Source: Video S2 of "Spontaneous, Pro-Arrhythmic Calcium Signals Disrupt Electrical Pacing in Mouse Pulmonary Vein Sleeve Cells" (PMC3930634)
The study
Pulmonary vein sleeve cells (PVCs) are myocyte-like cells that ensheath the pulmonary vein. The authors image them in living lung slices (about 180 µm thick) from adult female BALB/C mice, where they are cut off from the heart's pacemaker, and study their calcium signals and their response to electrical pacing.

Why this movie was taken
It is part of the basic description of PVC calcium signals without and with electric field stimulation (EFS). The slice is loaded with the calcium indicator Oregon Green BAPTA-1 (grey scale, brighter when calcium rises) and imaged by 2-photon microscopy. It is a single panel. The first frame has no label; the last carries the label "1 Hz EFS", meaning one stimulation pulse per second (40 V, 10 ms in the methods). Images were acquired at 30 per second; the file contains many repeated frames, so its playback timing is unsure. The paper's experiments were done at about 20°C. No clock or scale bar is visible in the frames supplied.

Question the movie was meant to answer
How does calcium behave over time and space, within and between PVCs, without stimulation and during 1 Hz EFS?

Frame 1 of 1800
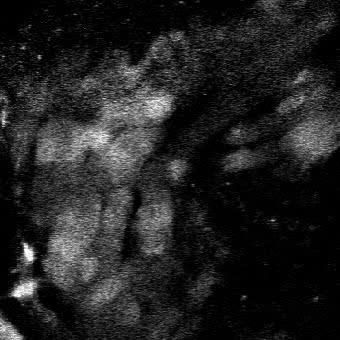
Pulmonary vein sleeve cells are cardiac-like myocytes wrapped around the vein, and here elongated cells lie side by side, separated by thin dark gaps, next to dark regions that are probably lumen or airspace. In cardiac muscle generally, an action potential opens L-type calcium channels, and the entering calcium triggers ryanodine receptors across the cell to release more from the sarcoplasmic reticulum (SR). SERCA and the sodium-calcium exchanger then clear it. Gap junctions can pass the action potential to neighbours, so a driven beat should look nearly simultaneous. An overloaded SR can also release calcium without an action potential, as a wave that creeps from one release site to the next and often stays within one cell. In the slice no beat arrives from the heart, so the movie can show what the cells do alone and whether 1 Hz pulses impose a common rhythm.

The cells are now unstimulated, and their calcium signal is uneven: some are brighter than their neighbours, and several have bright zones beside much dimmer cytoplasm. These zones could be local SR release or waves caught midway, which would mean the cells are active but out of step. Uneven dye loading or cell depth could give the same pattern, and one frame cannot separate them; zones that move or fade would point to calcium.

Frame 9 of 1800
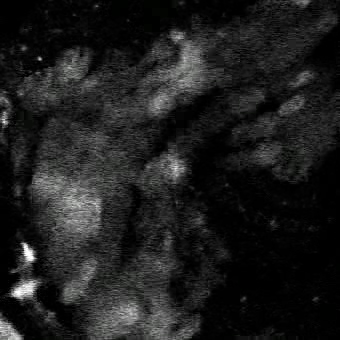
The unstimulated cells are releasing calcium as travelling waves, each on its own schedule. This settles the earlier doubt: most bright zones move, so they report calcium rather than uneven loading. In the elongated cell beside the narrow dark gap, the high-calcium zone runs from mid-cell to one end, leaving dim cytoplasm behind. In the broad neighbouring area, one front descends while another zone shifts up toward it, and by now they have merged. Other cells brighten or fade independently.

Progressive spread fits regenerative SR release, with calcium from one ryanodine-receptor cluster probably triggering the next and SERCA and the exchanger restoring the cytoplasm behind. An action potential should instead lift the whole cell almost at once. Uncertain playback timing prevents a speed estimate.

A few small ovals stay fixed and outlast the passing waves; they may be nuclei, where calcium falls more slowly in other cardiac myocytes. The brightest bodies at the tissue edge do not change, so they report no calcium event.

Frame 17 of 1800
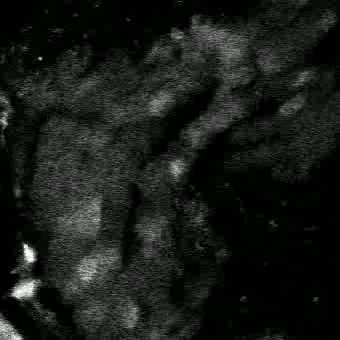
The unstimulated cells are still running their own calcium waves, and in the slender cell beside the dark gap two of them now converge. Calcium first rises near both ends of this cell with dim cytoplasm between, then the middle fills in until one raised zone spans most of its length. Two release sites probably fired separately. If so, the fronts should die where they meet, because ryanodine receptors and SR behind each one are still recovering.

Across the gap, the large wave moves on toward the upper tissue edge and beyond the end of the gap, while the cytoplasm it has left dims as calcium is cleared. An oval there stays bright, as does a compact body near the slender cell's lower end after its surroundings fade, supporting the idea of slow-clearing nuclei.

In the broad area, the signal shrinks against a straight side that is probably a cell border, with no matching rise beyond it. Calcium rises elsewhere at other moments, so these cells share no common beat.

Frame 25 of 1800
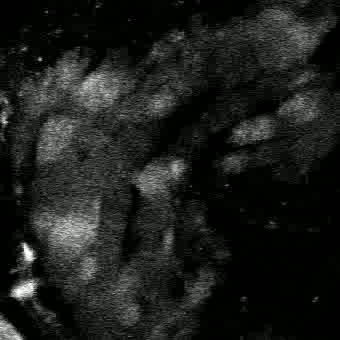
The unstimulated cells keep firing separately, and neighbours are out of step even where they touch. The cell right of the short vertical gap carries a wave from its middle to its upper end, its cytoplasm dimming behind as calcium is cleared; the slender cell next in line stays dim. That slender cell lost its raised calcium after its two waves met, as expected if both fronts ran into recovering release sites.

In the broad area, a new zone starts low and climbs until it spreads against the straight side. The strip beyond that side had its own rise earlier and is now dim, which strengthens the reading of a cell border. Calcium waves evidently do not cross here, probably because little calcium passes through gap junctions and no action potential is triggered.

Toward the far upper end, a fresh focus brightens, then broadens and dims. Parallel cells below it light up late, perhaps by coincidence. The oval low in the broad area outlasts its wave, again nucleus-like.

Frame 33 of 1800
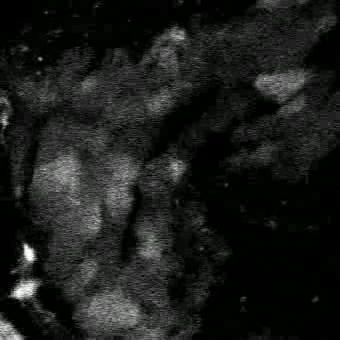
The unstimulated cells are still sending regenerative SR calcium release along their own lengths, and one release can now be seen to split. Below the short vertical gap, calcium rises over a broad patch whose middle then dims, leaving one zone climbing the cell right of the gap and another spreading toward the lower tissue edge. This fits a site firing in both directions, with recovering SR between the fronts, though overlapping cells could look similar.

In the broad area, the wave spans the width, then tilts as its far side climbs faster. The lagging part shrinks to an oval beside the straight border, either a slow front or another nucleus. The strip beyond now rises too, but first faintly near the gap's upper tip and with a dim band between, so it probably fired independently.

Along the upper edge, another wave travels toward the far end, leaving a small, nucleus-like oval raised. A cell beyond the long gap lights up as its neighbours fade, so there is still no shared beat.

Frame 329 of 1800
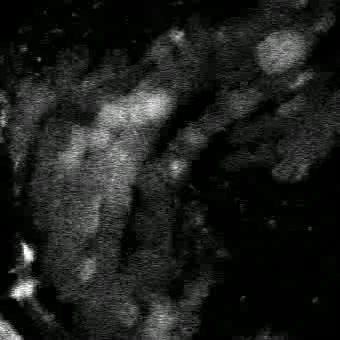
The unstimulated cells have kept cycling through release and recovery, with no obvious rise in resting calcium or loss of wave brightness. The SR evidently refills between waves, probably by SERCA, with calcium entry balancing what the exchanger removes.

Some sites fire repeatedly. The far upper focus swells, clears, then swells again, and in the broad area a front again starts low and climbs. Earlier in that cycle two raised zones there merged and faded, with no front continuing beyond, as expected if waves annihilate in recovering SR.

The strip beside the broad area carries its own wave from its lower end, which climbs faster and catches up with its neighbour's, further evidence of separate cells. The cell above the long gap now ignites while dim cytoplasm still separates it from those fronts. Its timing is not wholly free of the strip, however: over this stretch eight of its nine waves begin within nine frames after one in the strip's upper end, against about 37% expected by chance. A little calcium or depolarization may pass between them, or the two may be continuous out of plane. Its oval had stayed bright long after its previous wave, again nucleus-like. Across the field, cells still share no beat.

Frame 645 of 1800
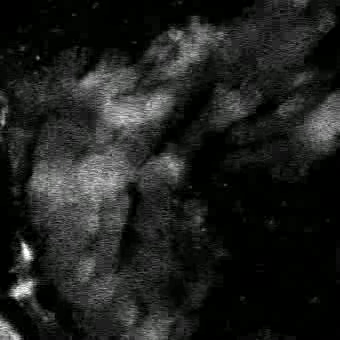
The unstimulated cells still cycle without a shared beat, and some release sites appear to be reused. In the broad area, a zone descending from the upper end again meets one from below, as it did early on. In one cycle they converge low down. In the next the low site fires first, before the upper one lights, and the climbing front meets the descending zone nearer the middle. This fits two SR release sites with separate, variable timing.

Between these cycles most cytoplasm is briefly dim, so cells still return to low calcium. Activity then returns staggered: below the short gap, then low in the broad area, then at its upper end and far upward. The quiet spell is therefore probably chance overlap of recovery times, with no common pacemaker. The oval beside the straight border fades slowly but stays visible through it, as a nucleus might, although extra indicator there could contribute.

Along the upper edge, raised calcium now shifts away from the far end, opposite to an earlier wave, so initiation there probably varies.

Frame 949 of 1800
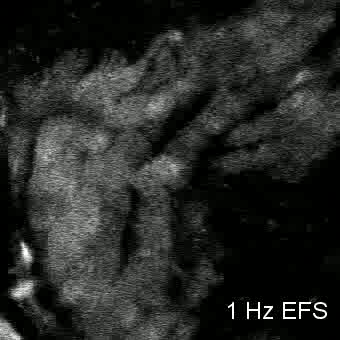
The electric pulses have probably just begun to drive the cells together. The 1 Hz label is already on, yet until just before this frame the cells keep their unstimulated habit: a wave sweeps the cell above the long gap, fronts wander through the broad area, and neighbours fire out of step. Either the label precedes the first pulse or early pulses failed to excite the tissue.

Calcium then rises across almost all cells within about three frames, including those beyond the long gap that had just been dim, with no front in between. This fits field-triggered action potentials opening L-type channels and recruiting ryanodine receptors throughout each cell. The bright bodies at the tissue edge barely change, which argues against a change in imaging gain.

The rise is uneven and dimmer than many wave crests, probably because this frame catches it on the way up. The broad area's upper end is brighter because it was already mid-wave. The strip beside it is still dimmer, but so early in the rise this need not mean a weak response. Uneven coupling could also contribute: isolated rat pulmonary vein myocytes with patchy transverse tubules release calcium promptly in some parts and later in others when paced (PMC5818479). One shared rise does not yet show a sustained 1 Hz rhythm.

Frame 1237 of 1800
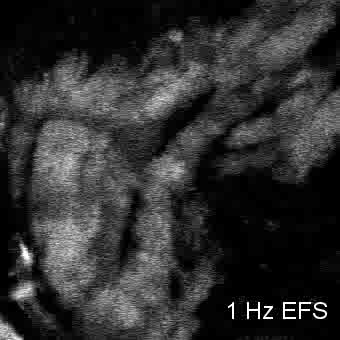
The pulses now impose a shared beat, but the cells still release calcium on their own between pulses. Since the first shared rise, tissue-wide rises have recurred about every 32 frames without a missed cycle, as 1 Hz pacing should produce if playback is near 30 frames per second. Each probably reflects action potentials recruiting release sites through most of the cells. The bright bodies at the tissue edge jerk slightly with every one, as they did not during unstimulated waves, so the driven release is probably synchronous enough to make the sleeve twitch.

After the rise before this one, cytoplasm dims everywhere together, a reset unlike the earlier staggered recoveries. Several ovals stay bright through the trough, strengthening the nuclear reading. About a third of the way through the cycle the far upper focus fires again, together with a site along the upper edge above the broad area. Scattered sites in the broad area and other cells follow, and separate waves spread until the next pulse. SR refilling and ryanodine-receptor recovery evidently take less than one pulse interval, so 1 Hz pacing synchronizes the cells without silencing their waves.

In the current rise, the upper strip beside the broad area stays dimmer just after its own wave has passed. This supports incomplete recovery, making driven calcium uneven within the common beat.

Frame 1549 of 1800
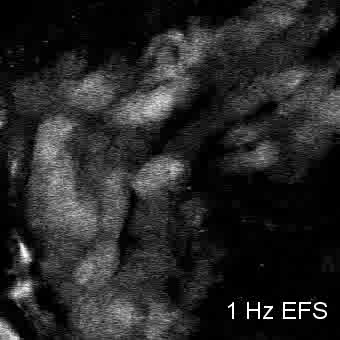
After nine more paced cycles, none missed, the PVCs still alternate between a shared driven release and their own calcium waves. Calcium rises across most cells within a few frames, including those beyond the long gap, then falls to a dim trough, so sustained 1 Hz pacing has neither silenced the waves nor obviously raised resting calcium.

The driven rise again depends on recent history. The upper strip beside the broad area, dim just before the last beat, brightens strongly in it. A patch in the middle of the broad area's upper part, which had been raised only a few frames earlier, stays weak, while the outer end of the same area, raised longer before, responds well. This reverses the earlier pattern and supports release-site recovery rather than a permanently weak strip.

A site along the upper edge, above the broad area, fires first out of the trough, and its wave separates in two directions. The far upper focus, which led an earlier trough, stays quiet. The low broad-area site follows, and its front now climbs the outer side. Separate waves run above the long gap and beside the short one. The current frame is therefore probably late between pulses: pacing resets the cells together, but SR release soon escapes that common rhythm.

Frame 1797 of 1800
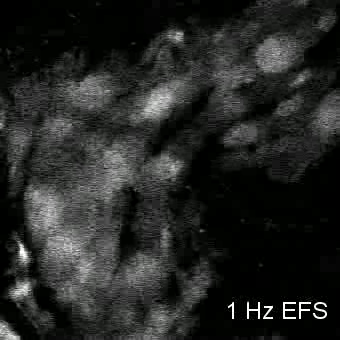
Under 1 Hz pacing the PVCs still mix a driven beat with their own waves, and sites that miss the beat seem to escape it first. Eight more shared rises have come at the same spacing, none skipped. In the latest, about 20 frames before this one, calcium rises through most cells almost together, probably by action potentials, then falls to a common trough. The broad area's upper outer end, raised just before that beat, responds weakly, as recovering release sites would. While most cytoplasm is dim, the same end fires, with only a patch beyond the long gap similarly raised. Having released little during the beat, its SR was probably refilled sooner.

The trough thus ends in a different order from before: the far upper focus lights only now, as a compact round zone. Calcium beside the short gap rises, then dims as the patch below brightens, and separate waves reappear above the long gap and in the broad area. Small ovals beyond the long gap stay bright through the trough, again nucleus-like.

The movie ends before another driven rise. Pacing has added a shared rhythm without suppressing spontaneous SR release.

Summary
Pulmonary vein sleeve cells handle calcium like heart muscle, and their SR can release it in two ways. Without stimulation (frames 1 to about 898), cells run their own calcium waves. A local site fires, release spreads progressively, probably from one ryanodine-receptor cluster to the next, and the cytoplasm dims behind it as calcium is cleared. Waves meet and die, mostly stay within apparent cell borders, and recur from some of the same sites without fading or a rise in resting calcium, so the SR evidently refills.

The 1 Hz label appears near frame 899, but waves continue alone until calcium rises almost everywhere at once, around frame 949. From then on 27 such rises follow each other about every 32 frames, none skipped, up to frame 1777. They probably reflect action potentials opening L-type channels and recruiting release through most of the cells. Bodies at the tissue edge jerk slightly with each one but not with the unstimulated waves, as if only the shared release makes the sleeve twitch together. A common trough follows, then scattered waves return before the next pulse, and this mixture persists to the end.

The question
The movie answers most of it. Unstimulated PVCs show asynchronous waves that travel within cells, with no common beat; no more than about a third of the tissue is strongly raised at any moment. Neighbours are not fully independent, however. The cell above the long gap usually fires within a dozen frames after the strip's upper end (80% of its waves, against 37% by chance), and a few other adjoining regions are linked in the same way, although continuity out of plane is possible. This fits weak coupling; in intact hearts, wave transmission between neighbours is likewise rare at rest and increases with calcium overload (reviewed in PMC4290493).

During 1 Hz EFS, calcium rises nearly together within and between cells, with about 60 to 90% of the tissue strongly raised at each crest, but spontaneous waves fill the intervals. If the rises mark 1 Hz pulses, the tissue answers each pulse from frame 949 on, while a typical site rises past half its usual wave height at about three crests in four. Pacing therefore adds a shared rhythm without abolishing the cells' own.

The pacing also serves as a clock: 32 frames per pulse puts playback near 30 frames per second. If that holds throughout, unstimulated waves recur about every 0.7 s low in the broad area, 1.1 s in the cell above the long gap and 2 s at the far upper focus. Without a scale bar, wave speed cannot be given. The movie records neither voltage nor channel activity, so the action-potential and SR mechanisms are inferred, and cell borders are unlabelled.

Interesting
1. Driven release depends on recent history. Sites whose own wave crested about 6 frames (0.2 s) before a driven crest reach only about a third of their usual wave height. At 9 frames they reach nearly two thirds, and by 12 to 15 frames (0.4 to 0.5 s) they respond almost fully. The level reached is itself low, so a raised baseline is not the reason. Release-site refractoriness or local SR depletion could explain it. Fairly sure of the effect, not of which cause. Test: vary the interval between wave and pulse while measuring SR calcium.

2. Certain sites fire repeatedly, notably the far upper focus (frames 25, 329, 1219, 1797) and the low broad-area site. They may have sensitive ryanodine receptors or fast SR refilling. No site always leads: after one beat the far focus fires first, after another a site on the upper edge. Recurrence is fairly certain, its cause is not. Test: map initiation over long recordings, then stain ryanodine receptors and SERCA, or apply low-dose tetracaine.

3. Small ovals stay bright after waves and through paced troughs. Six frames after a crest they keep about a quarter to two thirds of their rise, while nearby cytoplasm keeps about a seventh or less. Slow decay is typical of cardiac nuclei, where calcium can influence transcription (PMC10046765). They are also bright at rest, and similar ovals in the paper's calcium-removal movie stay bright after five minutes without external calcium and with waves absent, so extra indicator probably contributes too. Fairly sure that they are nuclei. Test: add a nuclear dye and a ratiometric or nucleus-targeted calcium sensor.

